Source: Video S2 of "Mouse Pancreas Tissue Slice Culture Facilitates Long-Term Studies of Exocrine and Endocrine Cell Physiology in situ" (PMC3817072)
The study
The authors cut 150 µm slices of adult mouse pancreas, keep them on collagen-coated membranes at the air-medium interface, and test the structure and function of exocrine acinar cells and endocrine beta cells over 7 days of culture.

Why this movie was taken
It is one of three matching recordings (day of preparation, day 4, day 7). This slice was cultured for 4 days in the optimized medium, then loaded with the calcium dye Oregon Green 488 BAPTA-1. The field shows acinar cells, grouped in acini, within a lobule. The slice is perfused at 37°C and stimulated with 10 pM caerulein, a secretagogue; the start of stimulation is not stated for this movie (60 s in the day-0 movie). Single-channel confocal imaging, optical section about 16 µm. Colour is a rainbow scale of dye fluorescence: blue low, green medium, red high calcium. One frame every 2 s, clock printed from 0 to 456 s. Scale bar 50 µm. Mouse strain is not specified for this slice.

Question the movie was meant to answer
Does calcium in acinar cells of a slice cultured for 4 days change when caerulein is applied, and if so, how, when and where in the lobule?

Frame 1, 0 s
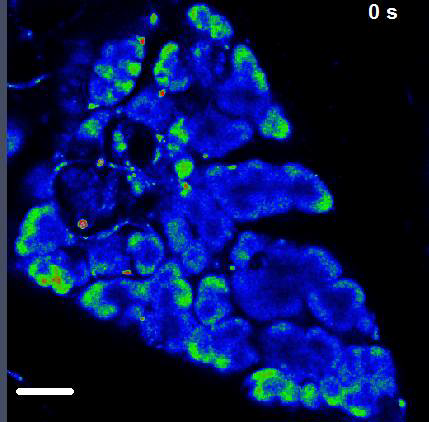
This lobule of exocrine pancreas is built from acini, clusters of pyramidal cells whose basal, ER- and nucleus-rich ends face outward and whose granule-filled apical ends surround a small lumen. In acinar cells generally, caerulein acts on CCK receptors. Gq and phospholipase C then make IP3, and IP3 receptors, densest near the apical pole, release ER calcium, with NAADP and cyclic ADP-ribose also contributing. At picomolar doses this usually gives repetitive spikes rather than one sustained rise; the spikes drive zymogen exocytosis, and gap junctions can coordinate neighbours. The experiment asks whether this chain still works after 4 days in culture.

One frame cannot show whether the tissue is at rest: the onset of caerulein is not given, and in acute slices about half of acinar cells already oscillate before stimulation (PMC9165796). The acini keep rounded outlines separated by dark clefts, so lobular architecture has survived. Most cells have low Oregon Green BAPTA-1 signal, while brighter cells and patches lie mainly along the outer, basal margins of acini. This dye is not ratiometric and localizes more strongly to the basal pole in healthy slices (PMC9165796), so that pattern need not mean higher basal calcium. The few smallest, most intense spots are probably damaged cells or debris. Changes within each cell over time will be the real test.

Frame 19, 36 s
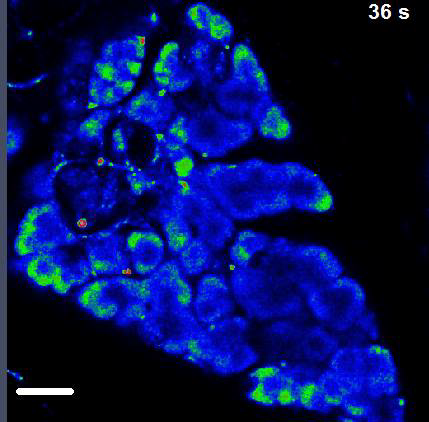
Acinar cells are already spiking, one or a few at a time, within the first 34 s, so this lobule is not silent when recording starts. The lower left-margin acinus is caught in a transient that falls within about 10 s. The upper end of the acinus above it then peaks near 10 s, the basal end of the upper-right acinus near 14 s, the outer neighbour of the large central acinus near 20 s, the elongated acinus's tip cell near 24 s and the outer side of the large central acinus near 26 s. A cell at that acinus's inner end rises from 28 s and peaks by 32 s. Each rise is modest, lasts 10 to 15 s and stays within its own acinus, which fits ER release followed by SERCA and plasma-membrane pump clearance. Either caerulein is already acting or the cells oscillate spontaneously; the matching day-0 slice is silent in its first minute, before stimulation.

Most of the lobule is quiet at any one moment. At 36 s the lower acini lose bright crescents and alter their outlines together, so the section has shifted in depth and the lower half cannot be read as a calcium change.

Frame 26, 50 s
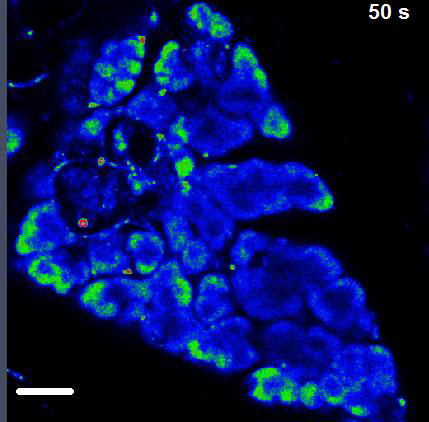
Isolated acinar cells go on releasing calcium while the section sits at its new depth. From 36 to 48 s the upper and left acini keep recognisable outlines, and there the lower end of the upper left-margin acinus brightens and peaks at 46 s over about 8 s. A cell in the upper-left acinus peaks near 48 s, and a small group of cells just outside the lobule's left border rises strongly from about 42 s to 48 s. These are local transients in separate places, well above the frame-to-frame noise, and no wave joins them. They fit single cells reaching their IP3 threshold independently, whether spontaneously or under caerulein.

The lower acini cannot be judged in the same way. They stay dimmer than before 36 s, then regain signal gradually and most clearly at 50 s as their outlines return, which is what a section drifting back toward its first level would produce. The lower-edge acinus brightens at its basal margin from about 46 s, but a calcium rise there is unproven. A real release should raise and lower signal within a cell whose outline stays fixed.

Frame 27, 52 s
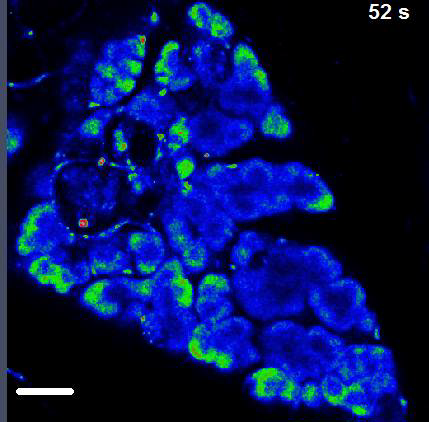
The acini are not showing a lobule-wide response here; the section has returned almost to the level it had before 36 s. Within 2 s, basal crescents brighten in several acini in the middle and along the lower edge of the lobule and recover the outlines they had at the start, while small debris-like specks and the thin strands between acini change too, which should not follow acinar calcium. Dye-rich basal cytoplasm has therefore re-entered the section, and crescents that look newly bright need not hold more calcium than before.

The lower-edge acinus may be signalling in addition: its basal crescent, brightening since about 46 s, now extends further along the margin and has a more intense core. IP3-driven ER release could do this, but release in acinar cells usually starts apically, several seconds before the basal pole (PMC9165796), and no apical onset or spreading wave is visible. A later fall within a stable outline would support a spike.

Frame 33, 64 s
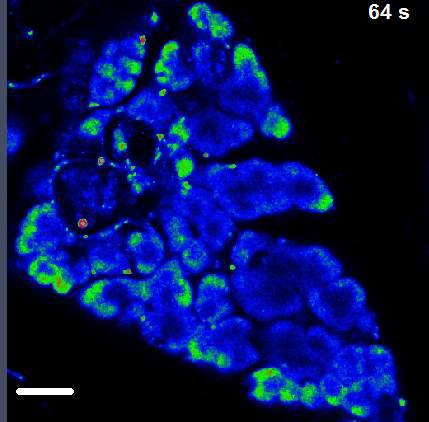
A few acinar cells spike while most of the lobule stays low, and the section is steady from about 54 s. The basal end of the upper-right acinus rises and peaks near 62 s, about 48 s after its previous transient, which makes it the first cell group here with a visible repeat. In the lower left-margin acinus one basal region brightens from about 60 s and has its most intense core at 64 s. The right-margin cluster and a basal cell of the tall acinus also begin to rise by 62 to 64 s. A repeated, single-acinus start is what cells with separate IP3 thresholds would give, but it does not distinguish early caerulein from spontaneous oscillation.

The lower-edge acinus loses the intense core of its basal crescent within about 4 s after 52 s, then holds nearly steady. That could be SERCA and plasma-membrane pumps clearing a small transient, but the section was still settling and neighbouring crescents dim with it, so depth movement explains it at least as well. No wave crosses the lobule.

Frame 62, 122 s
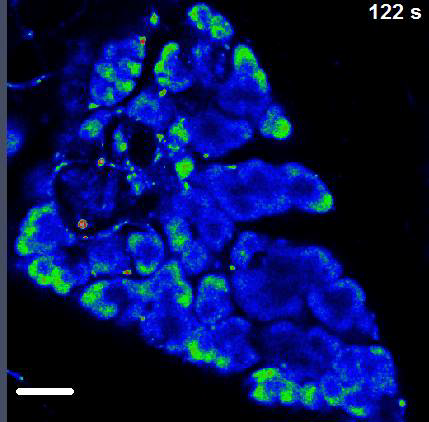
Acinar cells spike one after another through this minute, so the lobule is active although no two regions need move together. The right-margin cluster peaks near 68 s, the tall acinus's basal cell near 68 s and the elongated acinus's tip cell near 76 s. In the lower left-margin acinus one basal cell peaks at 64 s and its neighbour at about 74 s. The upper left-margin acinus peaks near 78 s, the large central acinus's outer neighbour near 88 s and the acinus beside the lower left-margin one near 96 s. Three cells of the upper-left acinus follow at about 98, 108 and 112 s, then the upper-right acinus near 116 s and the lower-edge acinus near 120 s, with the right-margin cluster rising again at 122 s. Each transient lasts some 10 to 15 s within a steady outline, fitting ER release and pump clearance rather than depth movement.

Recurrence is already visible: the upper-right acinus has fired at about 14, 62 and 116 s. The interior of the large central acinus stays flat. If caerulein began at 60 s, as on day 0, this could be its early effect added to earlier activity; day-0 cells first spiked about 20 to 40 s after stimulation.

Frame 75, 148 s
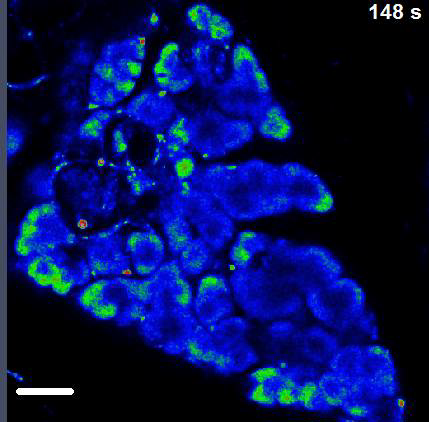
The left margin of the lobule fires as a group while other acini continue on their own schedules. In the upper left-margin acinus the lower end peaks near 128 s and its middle and upper cells near 138 to 140 s; the two basal cells of the lower left-margin acinus peak together at 140 to 142 s and lose most of their signal by 148 s. The 10 s delay within the upper acinus could be slow spread between coupled cells, or neighbours with slightly different thresholds. For the lower acinus this comes about 65 to 80 s after each cell's last peak, which supports repeated ER release with pumps clearing calcium in between.

Elsewhere the right-margin cluster peaks near 126 s, about 58 s after its last event, and declines by 140 s; the elongated acinus's tip cell peaks near 134 s and the large central acinus's outer neighbour near 138 s, about 50 s after its own. Such regularity is expected at picomolar caerulein but could also be spontaneous. At 148 s the section shifts in depth: lower-edge crescents dim and outlines change together, so only the upper and left acini can be followed into the next frames.

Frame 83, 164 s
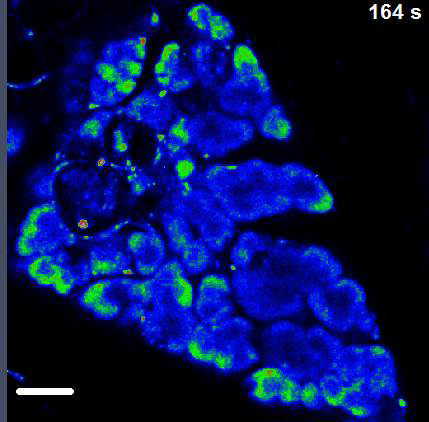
Individual acini fire at different times, as expected when each cell reaches its IP3 threshold separately. The cell at the inner end of the large central acinus brightens at 146 to 150 s and has mostly recovered by 158 s; it does so while the lower half of the lobule is dimmed by the depth shift, so this is a real release that the shift cannot explain. The mid-lobule acinus follows near 154 s, the acinus beside the lower left-margin one near 156 s, and a cell of the round left-centre acinus near 158 s. The basal end of the upper-right acinus rises from about 156 s and peaks near 162 s, some 46 s after its last peak, and cells of the upper-left acinus strengthen from 160 s and are still high at 164 s.

This staggered activity could be caerulein spiking, but spontaneous release remains possible. No apical onset is visible at one frame every 2 s, and no wave links these acini. Apart from its inner-end cell, the large central acinus stays quiet. At 164 s lower-edge crescents brighten together because the section returns to its former depth.

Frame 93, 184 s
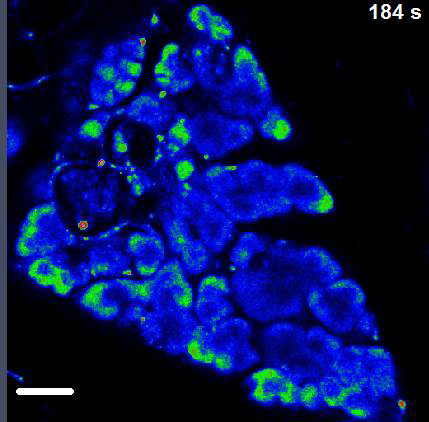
The lobule passes through a lull: for about 15 s few acinar cells are raised, and most of those are recovering. Cells of the upper-left acinus peak at about 162 to 172 s and then fall, and the basal end of the upper-right acinus weakens until about 180 s within a stable outline, as pumps would produce after the releases of the previous seconds. In the elongated acinus the tip cell strengthens steadily from about 170 s and is still high at 184 s, while its neighbours stay low, so gap junctions, if open, are not passing a visible wave.

New releases begin as the lull ends. The lower-edge acinus rises from about 178 s, and the right-margin cluster brightens sharply at 182 to 184 s, close to 60 s after its last peak at about 126 s. The section is steady here, so that rise is a calcium transient and its earlier peaks near 68 and 126 s give it a real rhythm of about one minute. The large central acinus remains quiet. Cells at this stage are clearly oscillating; whether caerulein drives them is still unproven.

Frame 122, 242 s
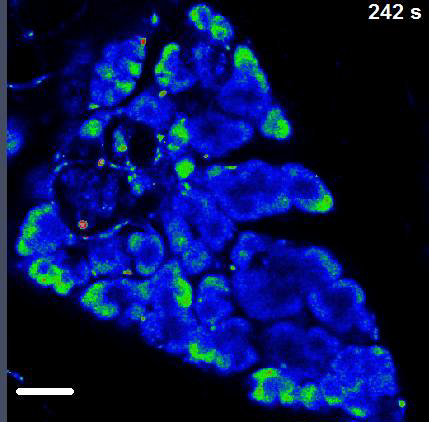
Acinar activity reaches its highest level so far, with new cells joining and more acini spiking close together. The right-margin cluster and elongated acinus's tip cell peak near 188 to 190 s. At the left margin the upper acinus peaks as a unit at about 202 to 210 s, while the lower one fires for a third time since its opening transient, one basal cell at 198 s and the adjoining one at 214 s. All three followed cells of the upper-left acinus peak within 6 s, at 208 to 214 s. The upper-right acinus and the large central acinus's inner-end cell also peak near 208 to 212 s. The round left-centre and mid-lobule acini follow at 222 to 228 s and the tall acinus's cell at 240 s.

Cells in the dim interior and lower rim of the large central acinus, flat since 54 s at the same depth, now show their first clear transients at about 212 to 222 s. At 200 to 220 s roughly 15% of cell-sized areas are raised at once, against about 2 to 6% from 60 to 145 s. Tight timing inside some acini fits gap-junction coupling, yet no wave crosses the lobule. This recruitment favours a developing caerulein response on top of the earlier activity.

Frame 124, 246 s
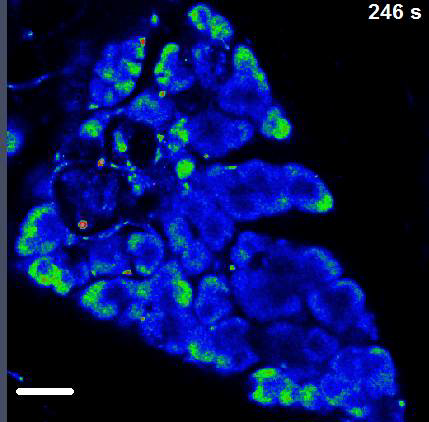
These 4 s catch acini at different points of their cycles, with no lobule-wide change. The right-margin cluster is rising again, and the small group of cells outside the left border is climbing toward another peak. The tall acinus's basal cell stays bright just after its peak at 240 s, with pump clearance only beginning. The upper-left acinus and the interior of the large central acinus lie between events.

The lower left-margin acinus is rising slowly and has a small, more intense basal core. It may be entering a fourth release, since the same cell last peaked near 198 s and has been repeating every 55 to 75 s, but a further rise is needed to show it.

The section stays essentially steady over this interval, so these are calcium changes. Such mixed phases continue the asynchronous spiking without adding new evidence about caerulein.

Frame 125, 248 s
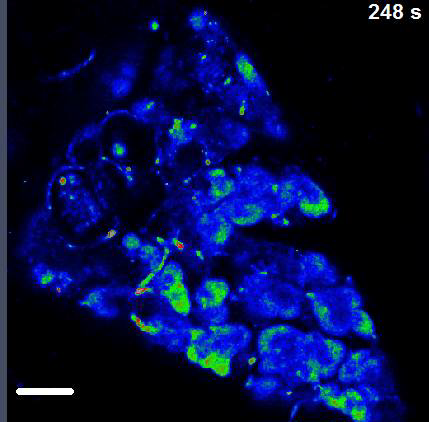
The calcium state of the acini cannot be compared across this 2 s step, because the section has almost certainly jumped to a different depth of the slice. The upper-left acinus and the upper left-margin acinus nearly vanish, lower acini acquire new outlines, and a thin, bright strand appears between them, perhaps a stellate-cell process or small vessel. Calcium release changes dye brightness, not tissue anatomy, and acinar cells could not rearrange this fast. The shift is far larger than earlier ones and probably tilted, with the upper and left lobule losing most tissue.

The elongated acinus remains recognisable and its outer tip cell still bright, so that cell may remain raised. A lower-edge acinus now has a broad basal signal with a near-saturated core, but newly sectioned cytoplasm could explain it. Only a remnant of the lower left-margin acinus is left, so its predicted fourth release may be untestable. The new plane needs its own baseline from 248 s.

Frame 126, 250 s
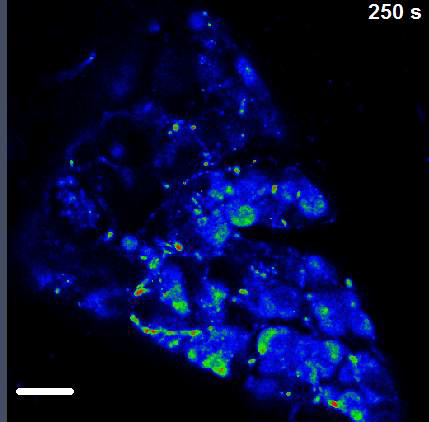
The section is still moving through the slice, so the acini's calcium cannot be followed across these 2 s, and I would withdraw 248 s as a baseline. Acini in the upper and left lobule lose still more of their outlines. The strand between the lower acini breaks up, while another thin, bright one appears along the upper border of the lower-edge acinus, probably a different stretch of stellate process, small vessel or septum.

In the elongated acinus, one cell's basal crescent becomes a filled, round profile. A calcium release could spread through the cytoplasm, but a section cutting nearer the cell's dye-rich basal cap would give the same shape, and the surrounding anatomy changes too. The outer tip cell dims, which for the same reason cannot be read as pump-driven recovery.

The lower-edge acinus keeps a bright basal core, so its calcium may be raised, though dense dye loading would also explain this. This interval says nothing about caerulein.

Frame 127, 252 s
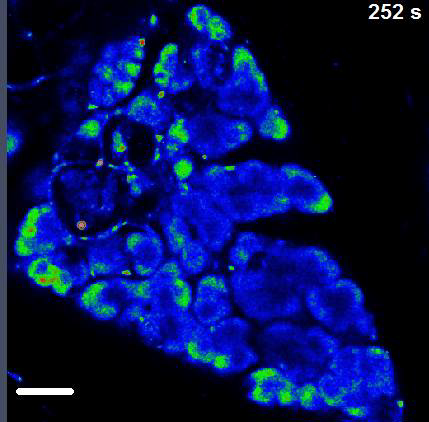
The acini come back into view because the section has returned to a level deeper within them, near the one before 248 s, and not because the whole lobule released calcium at once. The upper and left acini regain rounded outlines, dark clefts and basal crescents together, while the strand along the lower-edge acinus disappears. The filled, round profile in the elongated acinus is gone too, so it was probably an obliquely cut cell cap. The outer tip cell is bright at its basal end, so its dimming at 250 s was probably sectioning.

Both left-margin acini show intense basal crescents, and the lower one has a near-saturated core, roughly when its fourth release was due. Slow spiking could explain this, but the plane has just changed, so only a fall within a stable outline would confirm it.

Nearby, thin, beaded walls enclose dark, rounded spaces, probably small vessels or ducts. The large central acinus remains low, with no wave.

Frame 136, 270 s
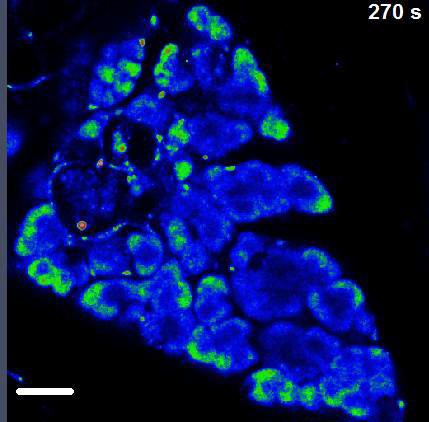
Many acini spike close together in the seconds after the section returns. The lower left-margin acinus completes its fourth release: one basal cell peaks near 254 s, the adjoining cell near 262 s, and both are low by 270 s within a stable outline, so pump-driven clearance explains the fall better than depth movement. The handover resembles the one at 198 to 214 s, fitting weak gap-junction coupling or slightly different thresholds. The acinus above it fires at 256 to 258 s and at its upper end near 266 s.

Other acini rise again on their own schedules. Cells of the upper-left acinus peak at 260 to 268 s, its neighbour at 260 to 270 s and the acinus beside the lower left-margin one near 262 s, each about 50 to 60 s after its last peak. The large central acinus's outer neighbour peaks near 270 s, about 44 s after its last, and cells along the large acinus's lower rim brighten again by 270 s, roughly 55 s after their first transient. The section is nearly steady from 254 s, so these are calcium rises. The repetition now includes the dim central cells and favours slow, IP3-driven spiking.

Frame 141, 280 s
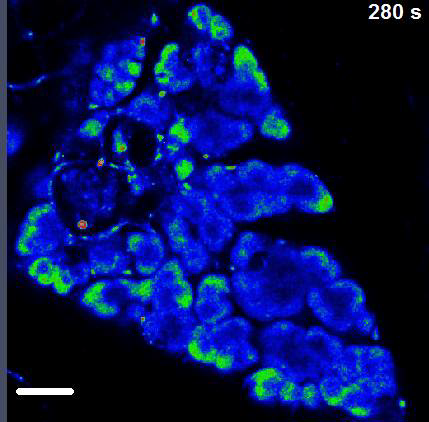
Activity moves from the left of the lobule to the right, as the left and upper-left acini recover and others fire. The lower left-margin acinus and the acinus above it stay low-to-moderate, and the upper-left acinus's basal patches weaken, consistent with SERCA and plasma-membrane pumps lowering cytosolic calcium. Meanwhile the basal end of the upper-right acinus fires strongly, peaking near 276 s, and the cytoplasm just below it peaks near 272 s. The right-margin cluster declines.

The large central acinus is not silent: several cells along its lower rim and outer part rise together over about 10 to 15 s and peak at roughly 272 to 278 s, while its round outer neighbour is falling from its peak at 270 s. These cells are dim at rest, so their rises look small, but they repeat the transients they gave near 220 s. At 280 s the outlines of the lower acini shift, so the section has moved slightly in depth and the brightening of the lower-edge crescents and of the elongated acinus's tip at that frame cannot be read as release. Cells remain at different phases of slow spiking.

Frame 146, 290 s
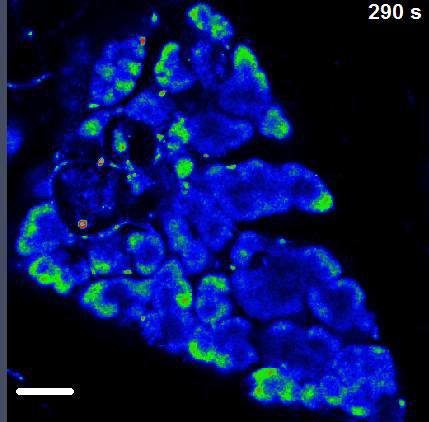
The acini continue staggered activity, with no lobule-wide recruitment and no wave. The section is still settling in depth until 284 s, so the intense core in the elongated acinus's tip cell at 280 to 284 s is not a secure release; the cell had been moderately raised since about 276 s and stays so. The bright lower-edge acinus near 284 s is equally hard to separate from the shift, although it comes about 48 s after that acinus's last peak.

From 284 s the outlines hold, and several cells start or complete real rises. The outer side of the large central acinus peaks near 286 s and a cell beside the lower left-margin acinus near 288 s. By 290 s the basal cell of the tall acinus is brightening strongly, about 50 s after its last peak, and the region between the left-margin and round left-centre acini is rising. The lower left-margin acinus is between releases, so its specks are too small to count. The pattern remains one of individual cells reaching threshold in turn, compatible with picomolar caerulein without proving it.

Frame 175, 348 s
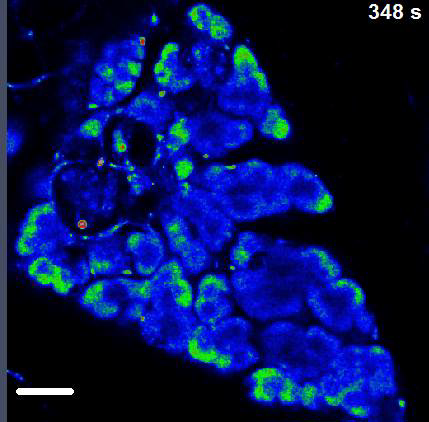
Most acini now show repeated spikes within steady outlines, each on its own schedule. The tall acinus's basal cell peaks at about 294 s and again, more strongly, at 338 s. The large central acinus's inner-end cell fires near 296 s and 346 s, so it too repeats at about 50 s. The round left-centre and mid-lobule acini peak at 300 to 308 s, the right-margin cluster near 312 s and the elongated acinus's tip cell near 330 s. Cells of the upper-left acinus fire within about 6 s of one another, at 318 to 324 s. All fit ER release, pump-driven recovery and renewed release.

The lower left-margin acinus fires a fifth time, one basal cell at 314 s and the adjoining one at 330 s, a wider gap than the 8 s at the previous release. The acinus above it peaks as a unit at 332 to 336 s. Some acini are therefore tightly coordinated while others hold cells with separate cycles.

The dim lower-rim cells of the large central acinus spike again, most between about 330 and 345 s, so recruitment there persists. Regular spiking of this kind is what picomolar caerulein usually produces, though the pre-existing activity still prevents firm attribution.

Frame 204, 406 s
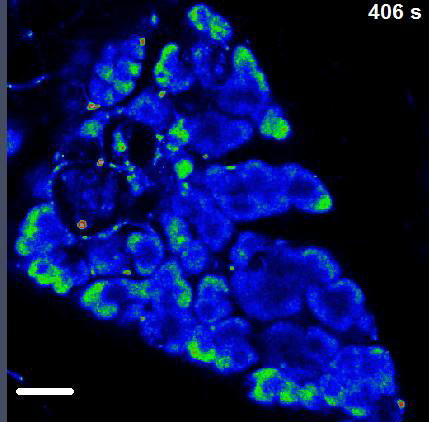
Acinar cells go on spiking out of step within outlines that barely change. The lower left-margin acinus fires a sixth time, one basal cell near 360 s and the adjoining cell near 394 s. Their gap has widened from about 8 s at the fourth release to 16 s and now 34 s, so these neighbours run separate cycles of different length and my coupling suggestion weakens for this pair. The upper-left acinus behaves oppositely: its three followed cells peak together at 372 to 374 s, which fits effective gap-junction coupling or a shared drive.

The round left-centre and mid-lobule acini peak at 368 to 372 s, the elongated acinus's tip cell near 366 s, the tall acinus's basal cell near 386 s and the upper-right acinus near 392 s. The right-margin cluster fires near 352 and 402 s. The large central acinus's inner-end cell recovers from its 346 s spike, the outer neighbour peaks near 352 and 392 s, and dim cells of the large acinus itself fire at about 356 to 366 s and 384 to 390 s. Spiking is therefore sustained and reaches most acini, at intervals typical of low-dose caerulein in slices (about 0.02 Hz at 10 pM; PMC9165796).

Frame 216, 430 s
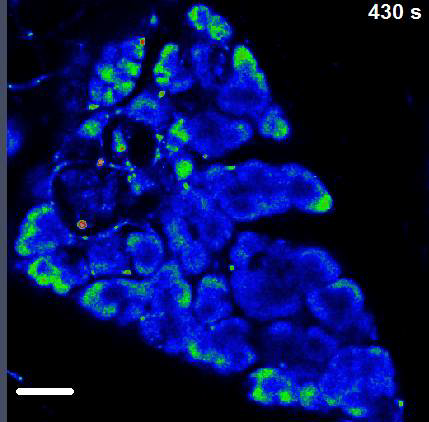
Acinar cells continue to release and clear calcium out of step. On the outer side of the large central acinus the crescent strengthens to about 412 s and fades by 430 s within a stable outline, a repeat of this region's transients near 286 and 344 s; its round outer neighbour rises at 426 to 430 s, about 40 s after its last peak. A lag of this length suggests separate thresholds rather than a wave.

Both left-margin acini peak together at 416 s in the cells that face each other's basal margins, and mostly recover by 426 s. They fired far apart in the preceding minute, so this coincidence is probably two cycles meeting. The elongated acinus's tip cell gives one of its strongest spikes at about 424 s, some 58 s after its last, and the upper-left acinus fires cell by cell, at about 422 and 430 s. The right-margin cluster recovers from its 402 s spike.

Resting signal falls slowly in the lower and right acini but hardly at all in the upper-left, so slow depth drift probably contributes more than bleaching. Repeated calcium cycling thus persists after 4 days in culture.

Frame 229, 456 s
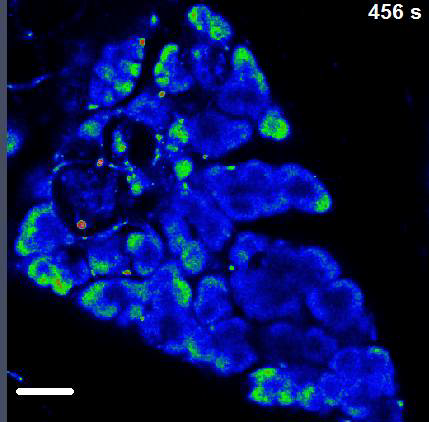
Acinar cells are still spiking independently as the recording ends. The inner-end cell of the large central acinus gives a clear single-cell transient: it brightens from 434 s, peaks near 442 s and fades by 448 to 456 s within a stable outline, fitting brief ER release and prompt pump clearance. It repeats this cell's spikes near 296 and 346 s, now at a longer interval of about 96 s, and it does not spread through the acinus.

The upper-right acinus and the large central acinus's outer neighbour peak near 434 s. The upper-left acinus completes its sequence near 436 s and recovers. From about 448 s another set of cells rises together: the upper-left cell of the round left-centre acinus, the mid-lobule acinus, the right-margin cluster and the adjoining cell of the lower left-margin acinus, all still high at 456 s. They have different intervals, so this overlap is probably cycles coinciding. The lower acinar region keeps dimming slowly, probably depth drift.

After 4 days, acinar cells therefore sustain asynchronous, repetitive calcium cycling that matches a low-dose secretagogue response. The activity already present at 0 s and the unmarked onset keep attribution to caerulein probable rather than proven.

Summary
Acinar cells release digestive enzymes when CCK-receptor signalling raises IP3 and empties ER calcium; pumps then clear the cytosol, and low agonist doses usually make this cycle repeat. After 4 days in culture the acini kept rounded outlines and brighter basal margins, the latter partly dye distribution. Single cells and acini were already spiking at 0 to 34 s, at the left margin, upper right, elongated tip and large central acinus. From 54 to 144 s more joined in turn, and activity rose to a peak at about 200 to 220 s, when cells in the dim large central acinus gave their first clear transients and then repeated. Spiking continued to 456 s. Individual transients lasted about 14 s and recurred about every 60 s; for example, the upper-right acinus peaked near 116, 162, 208, 234 and 276 s and one left-margin cell near 74, 140, 198, 254, 314, 360 and 416 s. Depth shifts affect 36-52, 148-164, 248-252 and 280-284 s. No lobule-wide wave was visible.

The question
Yes, calcium changes, as repeated transients in most acini; that caerulein drives them is probable but not proven. Events per cell-sized area rose from about 0.3 per minute at 54-100 s to 0.5 at 100-144 s and 0.8 at 184-236 s, then about 0.7. Areas that had fired went from roughly 30% at 100 s to 77% at 236 s and 90% by 400 s. Intervals shortened as well, from about 70 to 55 s in 16 cells or acini followed by hand. The day-0 recording, analysed the same way, is silent for its first minute, spikes from about 20 to 40 s after caerulein and settles at intervals of about 75 s; the day-7 recording shows repeated spiking in far fewer areas (9% with three or more events, against 75% here, a count that includes some depth artefacts). Published slices at 10 pM give about 0.02 Hz after 90 to 120 s (PMC9165796). The pattern here matches those responses. However, this lobule was never silent: either the drug arrived before recording, or spontaneous oscillation, reported in about half of acinar cells in acute slices (PMC9165796), preceded it. With no marked onset, washout or antagonist these cannot be separated. There was no sustained rise of resting calcium.

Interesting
1. Cells both speed up and increase in number until about 220 s. Slowly rising IP3, as caerulein diffuses in, would do both. Confidence is moderate for the change, since it appears at matching depths, and low for the cause. A marked onset, vehicle control and CCK1-receptor antagonist would test it.

2. Coordination is local. Activity is correlated between areas up to about 20 µm apart and nearly lost beyond about 30 µm. Three cells of the upper-left acinus peak within about 2 to 10 s of each other, while two cells of the lower left-margin acinus drift from about 8 s apart to 34 s. Slices generally show synchrony within but not between acini (PMC9165796), so gap-junction coupling probably survives in some acini and is weak in others. Confidence is moderate for timing, low for coupling. Dye transfer and a gap-junction blocker, compared with day 0, would help.

3. The large central acinus looks low but is not unresponsive. Its inner-end cell fires near 32, 150, 212, 296, 346 and 442 s, and its dim cells, recruited at about 212-222 s, give rises similar in proportion to those of bright acini. Low dye or more granules probably explains the dimness, and late drug access or lower sensitivity the delay. Confidence is moderate for the response, low for the cause. A ratiometric dye and a dose series would distinguish these.

